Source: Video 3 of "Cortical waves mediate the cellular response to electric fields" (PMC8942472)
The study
The authors electrically fuse Dictyostelium discoideum cells into giant cells, up to ten times the diameter of a single cell, place them on flat or nanoridged surfaces, and film signalling and actin activity at the membrane with and without an applied electric field.

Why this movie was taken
It is part of the basic description of giant cells on a ridged surface; the caption mentions no electric field. The cell expresses PHCrac-GFP (green), which reports the membrane lipid PIP3, a readout of signal-transduction activity, and limE-RFP (red), which reports filamentous actin. Confocal images show the basal surface, the side touching the substrate, in one merged panel. The ridges are not labelled in the frames; their spacing and direction are not given for this movie. Images were taken every 10 s and play at 5 frames/s; file frames may repeat. The printed clock runs from 00:00 to 09:30, read as min:s, which fits that interval. Scale bar 10 µm.

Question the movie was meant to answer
Where do PIP3 and F-actin signals appear on the basal surface of a giant cell on ridges, what shape do they take, and how do they change over time?

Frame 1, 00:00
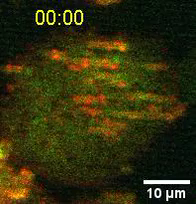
This is a giant Dictyostelium cell, made by fusing many single cells, pressing a basal membrane roughly 40 µm across onto a ridged surface. In Dictyostelium, Ras and PI3K activity raises PIP3, which recruits PHCrac, while PTEN removes it. This signalling network is excitable: a local patch can fire, spread and then become refractory. It is coupled to an actin network that pushes out protrusions and can also flicker on its own. A membrane this large has room for several events at once, so the movie can test whether ridges shape where they start and how they spread.

The cell is already active, but only over part of its base. LimE marks F-actin in short bars and puncta, lined up in roughly parallel rows several micrometres long, probably along the ridges, which are not themselves visible. PHCrac overlaps some rows, suggesting PIP3 there, while other rows are mostly limE. That could mean actin assembly without much PIP3, or the two signals at different phases of an event. The rest of the base, including the broad region in the close-up, shows only diffuse, grainy PHCrac, probably largely unbound reporter, and little F-actin. It is quiescent or refractory; one frame cannot say which. Neighbouring cells at the border are strongly labelled by both reporters.

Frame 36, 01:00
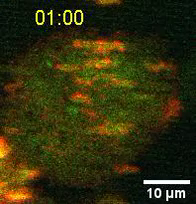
The cell keeps its signalling and actin activity in the same rows while turning over what is inside them, which strengthens the idea that ridges guide these events. Over the minute, F-actin segments shift or lengthen by roughly 3-4 µm along their rows but barely widen. One upper segment extends toward one side of the cell while another, in the next row, extends the opposite way. This looks like assembly at one end and disassembly at the other, rather than filaments sliding, and argues against a single wave sweeping the base.

Other sites switch on or off. An isolated limE punctum fades by about 00:50, and a faint spot at the lower margin grows into a streak about 5 µm long. Toward the pointed edge, one row loses limE before its PHCrac fades, so PIP3 may outlast actin there. That edge pulls in slightly as a limE-rich, PHCrac-poor patch forms, possibly cortical actin during retraction. Much of the lower base stays quiet.

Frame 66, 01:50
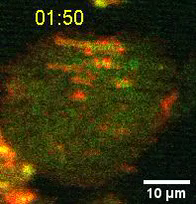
The cell sustains and extends signalling in its upper rows while events elsewhere run down, so activity is locally independent across the base. The row nearest the upper margin lengthens steadily by about 4 µm in 50 s, with its limE-rich tip advancing while its other end holds still. One-ended growth fits actin assembly spreading along the row, probably biased by a ridge.

By 01:50 PHCrac fills much of this row's interior, with brighter limE puncta along its borders; in the next row, limE puncta similarly surround a PHCrac-rich core. This suggests PIP3 patches edged by actin assembly, though actin concentrated on ridge flanks could look the same.

Meanwhile, a lower row breaks into faint remnants and the streak at the lower margin dims. Near the pointed edge, a row loses limE first, leaving weak PHCrac that then fades, supporting PIP3 outlasting actin. The edge's limE-rich band narrows and stretches along the membrane as it draws slightly inward, consistent with a retracting cortex.

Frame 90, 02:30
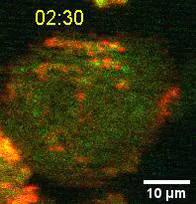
The cell keeps propagating actin assembly along its upper rows, but activity now also crosses between them, so the ridges probably bias spread without strictly confining it. The uppermost row advances at the same end by about 2 µm in 40 s and its tip becomes richer in limE. The next row extends a similar distance; by 02:10 its tip turns sideways as an F-actin arm reaching the level of the row below, enclosing a patch low in both reporters. By 02:30 the lower arm has faded, leaving a hook. This could be one front spanning adjacent ridges, with the dim patch recently spent or lifted out of the focal plane.

PHCrac persists among limE puncta behind these tips, so PIP3 remains where actin is still turning over. Elsewhere, a middle row, already reduced to a single limE focus, shrinks further; it carries no PHCrac above its surroundings, so actin can persist there without detectable local PIP3. Older lower remnants fade and a new limE streak appears nearby. The limE-rich, PHCrac-poor edge band broadens without further retraction, which weakens the earlier retracting-cortex reading.

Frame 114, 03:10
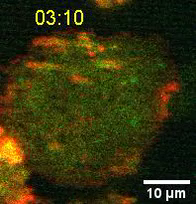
The upper rows now behave as travelling bands of actin assembly: the leading ends keep advancing while older stretches behind them switch off. In 40 s the uppermost tip moves about 2-3 µm, reaching the cell margin, while the middle of its row loses limE and PHCrac and splits it in two. The next row advances nearly 3 µm but its trailing end retreats further, so it shortens. This updates my earlier picture of growth from a stationary rear. Recovery or refractoriness behind the front probably clears the rear.

The hook's sideways arm is gone by 02:50, leaving a straight row, so spread between rows was brief here. Just below, a row that had lost most of its limE by 02:30 refires: its faint remnant, still carrying PHCrac, gains a strong limE focus by 02:50 and stretches into a 4-5 µm streak parallel to the rows. The same site can therefore fire again within a minute.

Elsewhere, the shrinking limE focus disappears, and a lower limE streak gains PHCrac as its limE falls, so PIP3 peaks late there. The limE-rich edge band also moves inward again, by about 1.5 µm along its middle, which restores the retracting-cortex reading.

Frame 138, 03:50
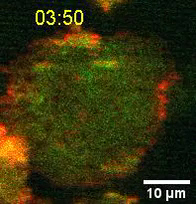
The travelling bands in the upper rows now run down, while the cell concentrates actin assembly and signalling at the upper margin. The uppermost row's front, which had reached the margin, fades there, probably because it ran out of excitable membrane. The next row's tip loses limE first and its end recedes about 1-2 µm, leaving by 03:30 a PHCrac-rich remnant that then dims. Another segment farther along passes through a similar PHCrac-rich phase, with PHCrac rising while limE falls, so a late PIP3 peak is now a repeated pattern. The row that refired near 02:50 shrinks to almost nothing, so this firing lasted roughly a minute.

Meanwhile, the slanted chain of puncta behind the old front gives way to a patch about 10 µm long, parallel to the rows. PHCrac fills its interior, limE foci mark both ends, and the membrane bulges outward slightly, consistent with a small actin-driven protrusion. The PHCrac-poor edge band breaks into separate limE foci as the membrane there draws in by about 2 µm, so this margin retracts while the upper one pushes out. The margin across from it is also richer in limE than in PHCrac.

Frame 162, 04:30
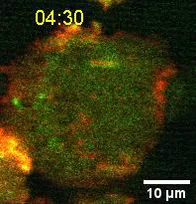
The cell turns the patch at its upper margin into an expanding protrusion. From 04:00 its two limE-rich ends push outward by roughly 2-3 µm and separate, one spreading along the margin and the other forming a small knob that loses limE by 04:30. PHCrac fades between them, leaving an arch. This fits actin assembly following a diverging signalling front with a recovering centre.

Inside the margin, the remnant of one row disappears, but its neighbour survives: its limE holds steady overall and brightens at one end while its PHCrac declines. So a PHCrac-rich phase does not always mean termination, as I implied earlier. At the lower margin, a diffuse PHCrac-containing patch becomes a limE-rich streak about 9 µm long, parallel to the rows, so another event has aligned, probably along a ridge.

The two reporters also separate: compact PHCrac spots with little limE appear on one side of the base, possibly PIP3 patches or PIP3-bearing vesicles, while small limE puncta flicker nearer the middle, probably independent actin activity. The PHCrac-poor edge band keeps drawing in, by about 2 µm nearer the upper corner, so retraction is moving along this margin.

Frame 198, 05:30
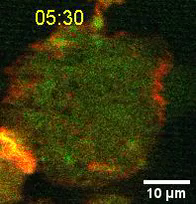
The cell shuts down its last long-lived upper row while its remaining actin fronts travel along the margin and the lower base. In the upper row, limE and PHCrac fall together from 04:50, to about half by 05:00 and a faint trace by 05:10, so here PIP3 does not outlast actin as it did in earlier rows.

At the upper margin, the arch's limE-rich front creeps sideways and breaks into short streaks, with PHCrac behind them, consistent with a weakening front aligned by ridges. The knob rounds up and becomes PHCrac-rich as a limE-rich process from a neighbouring cell appears to meet it; whether contact triggers this is unclear.

The lower streak behaves as a travelling band: its limE-rich end advances about 2 µm while its rear retreats about 4 µm, shortening it to roughly 7 µm. Near the vacated end, a PHCrac patch about 3 µm wide brightens and moves inward across the rows by roughly 3 µm in 40 s, gaining only weak limE by 05:30. PIP3 can therefore lead actin and cross the row direction. The PHCrac-poor edge band persists as the margin draws in by about 1 µm, so its actin probably does not depend on local PIP3.

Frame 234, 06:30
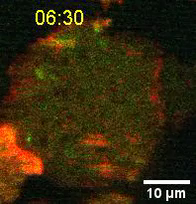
The cell fires a new actin event on its lower base, in a region that had been mostly quiet. Faint limE puncta gather about 6 µm inward of the existing lower streak by 06:00, and within 20-30 s they become a streak about 6 µm long, parallel to the rows. Scattered actin foci therefore seem to be organised into a line, probably by a ridge. PHCrac there stays only about 10% above its surroundings while limE nearly doubles, so actin leads. This was already so by 06:20, before PHCrac signal drops by about a fifth everywhere at 06:30, an imaging change.

The older streak loses about a third of its limE and spreads into a longer, PHCrac-containing band, then regains limE near its middle by 06:30: another revival rather than an ending. Nearby, a PHCrac spot disperses, re-brightens at 06:10 and fades without a limE streak, so local PIP3 need not trigger strong actin assembly.

At the upper margin, short streaks merge into one carrying both reporters, and the knob persists after the neighbour's process withdraws. The PHCrac-poor edge band finally thins after its upper part draws in by about 2 µm, as a dim region becomes clearer beyond it, possibly a weakly attached lobe or another cell.

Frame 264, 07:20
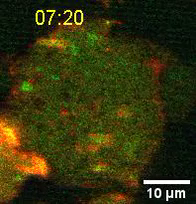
The cell now brings PIP3 into the lower event that began as F-actin alone, so actin led the strong PIP3 signal here. By 07:00 the limE streak has split into short parallel bars, and by 07:20 PHCrac fills a core between them, resembling the earlier upper rows. PHCrac returns everywhere at 07:00 after a uniform imaging dip, but the core also rises relative to its surroundings, from about 10% to nearly 40% above them. A second site nearer the pointed edge repeats the order: limE appears by 07:00, and PHCrac strengthens there by 07:10. The older lower streak contracts to about half its length, keeping its limE while PHCrac rises.

Elsewhere PIP3 and actin separate again. A compact PHCrac spot, about 2 µm wide, moves about 4 µm toward and along the margin opposite the pointed edge, with little adjoining limE. It stays compact and crosses the row direction, as a vesicle or a drifting PIP3 patch might. More PHCrac spots form inside the upper margin, while the streak there shortens. The knob collapses to a thin limE process with a bright base, possibly a filopodium or retraction fibre. The PHCrac-poor edge band weakens except for one limE-rich focus, so its cortical actin is being redistributed rather than simply lost.

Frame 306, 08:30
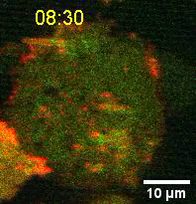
The cell enters a more active phase: a new event fires mid-base and the lower one spreads, while its margin is remodelled. The lower PHCrac core expands from about 5 to 8 µm and breaks into several short streaks and limE foci on neighbouring lines, so activity spreads across rows while each piece stays aligned, probably by ridges. Below it, the compact older streak refires, its limE peaking near 07:50 before falling again. Mid-base, a limE focus appears by 07:50, splits, and by 08:30 includes a 7 µm streak carrying PHCrac too. PHCrac clearly exceeds its surroundings only from 08:10, so F-actin again comes before strong PIP3.

At the upper margin, the streak's outer tip, initially limE-rich, advances about 3 µm with PHCrac behind it, making a narrow, probably ridge-guided protrusion. PHCrac-poor F-actin also lines the margin just below this protrusion. On the opposite side, the edge band's surviving limE focus grows into a strip. Both margins draw in by about 2 µm, again consistent with a retracting cortex. The compact PHCrac spot drifts about 2.5 µm and fades by 08:30 without becoming a limE streak, so a patch or vesicle both remain possible.

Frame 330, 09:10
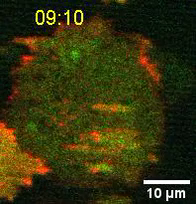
The cell consolidates its scattered lower foci into long parallel rows, the clearest case yet of one active area being combed into lines, probably by ridges. By 08:50 limE foci and short streaks around the PHCrac core have joined into two main rows, each more than 10 µm long. Their limE-rich ends face the same way; one gains about 2 µm between 08:50 and 09:10, with PHCrac concentrated behind. A shorter row below gains PHCrac beside a limE focus, repeating this front-to-rear order. The mid-base streak survives nearly unchanged in length, while limE foci around it fade.

At the upper margin, the narrow protrusion gains nearly 2 µm by 08:50, then stalls as PHCrac weakens behind it. On the opposite side, the PHCrac-poor limE strip lengthens toward the upper margin as the membrane draws in by about 1-1.5 µm, continuing the retraction seen along this side earlier. Two compact PHCrac spots appear elsewhere without strong adjoining limE, so PIP3 patches or vesicles again remain possible.

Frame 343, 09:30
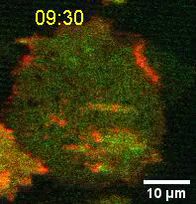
The cell's lower rows stop advancing and their actin breaks up while PHCrac spreads behind them. The limE-rich ends hold still, limE splits into foci and short bars, and PHCrac fills the space between rows, extending about 2 µm toward the opposite margin and forming a bright strip there by 09:30. Signalling thus now crosses the lines it was combed into, supporting ridges as a bias rather than a barrier. The mid-base streak thins while its limE-rich end gains about 1 µm.

Nearby, two PHCrac-poor limE foci strengthen and nearly join obliquely to the rows, so young actin events need not start aligned. The compact PHCrac spots disperse within 10-20 s without strong limE, still fitting PIP3 patches or vesicles leaving focus.

At the upper margin, the narrow protrusion withdraws about 1 µm as limE dims. Opposite, the PHCrac-poor limE strip lengthens and thickens as the membrane draws in further, again consistent with a retracting cortex. Recording ends with the lower event still active.

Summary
The cell runs many local, short-lived signalling and actin events across its base. In Dictyostelium, an excitable Ras/PI3K network makes PIP3 patches, which PHCrac reports, coupled to actin assembly, which limE reports. At 00:00 F-actin already forms parallel rows, overlapping PHCrac in places. The uppermost row's limE-rich tip advances steadily, about 12 µm by 03:20 (near 4 µm/min), with PHCrac among and behind it. From about 03:00 the upper rows behave as travelling bands, switching off behind, and the last long-lived one is nearly gone by 05:10. Meanwhile the upper margin pushes out an arch-shaped protrusion (03:50-04:30), which later weakens. Activity then shifts to the lower base: limE foci become a streak at 06:00-06:30, gain a PHCrac core by 07:20, and form rows over 10 µm long by 09:10. At 09:30 limE is fragmenting while PHCrac spreads across rows. A limE-rich, PHCrac-poor band lines a margin that draws inward for much of the movie, probably as retracting cortex.

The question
The movie answers this largely. Both signals appear at scattered interior sites and along the margin, mostly as parallel streaks about 2 µm wide and up to 15 µm long (00:00, 02:30, 04:30, 09:30). They extend along their length, often with limE at the tip and PHCrac behind or inside, and last from about a minute to several minutes. PHCrac also forms compact spots, a patch moving across rows (04:50-05:40) and, at 09:30, a broad patch spanning rows. Ridges are not visible, but alignment by ridges is supported by the study's flat-surface giant cell (Video 2). There limE forms broad, curved bands several micrometres wide with no such alignment, whereas about 70% of limE patches here lie within 20° of one axis. It is one cell of each kind. In neutrophil-like cells, ridges likewise guide one-dimensional actin waves (PMC9092214). Brief sideways spread (02:10-02:30) and oblique foci at 09:30 suggest bias rather than confinement.

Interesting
1. F-actin preceded strong PHCrac in two events (06:00-07:00, 07:50-08:10), but PHCrac came first in one weak event (05:10-05:40). PHCrac often peaked late or outlasted limE, though both faded together in the last upper row. On flat surfaces, limE borders PHCrac bands, and actin is proposed to feed back on signalling (PMC6413885). Confidence is moderate for the order, low for the cause, since weak early PIP3 could be missed. Faster imaging with a Ras reporter, with and without latrunculin, would test it.

2. One margin stayed limE-rich and PHCrac-poor from about 01:00 to 06:00 and drew in by about 3 µm, stretch by stretch, with retraction moving along it toward the upper corner. The band then thinned and regrew as the corner drew in again (07:40-09:30). This may be contractile rear cortex; the link to retraction is fairly clear, contraction is not shown. Imaging myosin II and PTEN there, or using myosin-null cells, would help.

3. Compact PHCrac spots appeared, drifted or dispersed with little limE. One stayed about 2 µm wide while moving roughly 6 µm along the margin, across the row direction (06:40-08:00). They could be PIP3 patches that fail to trigger actin, or PIP3-bearing vesicles; released macropinosomes keep PIP3, but only briefly (PMC7614961). Confidence is low for either. A membrane dye, a fluid marker and z-stacks would separate them.

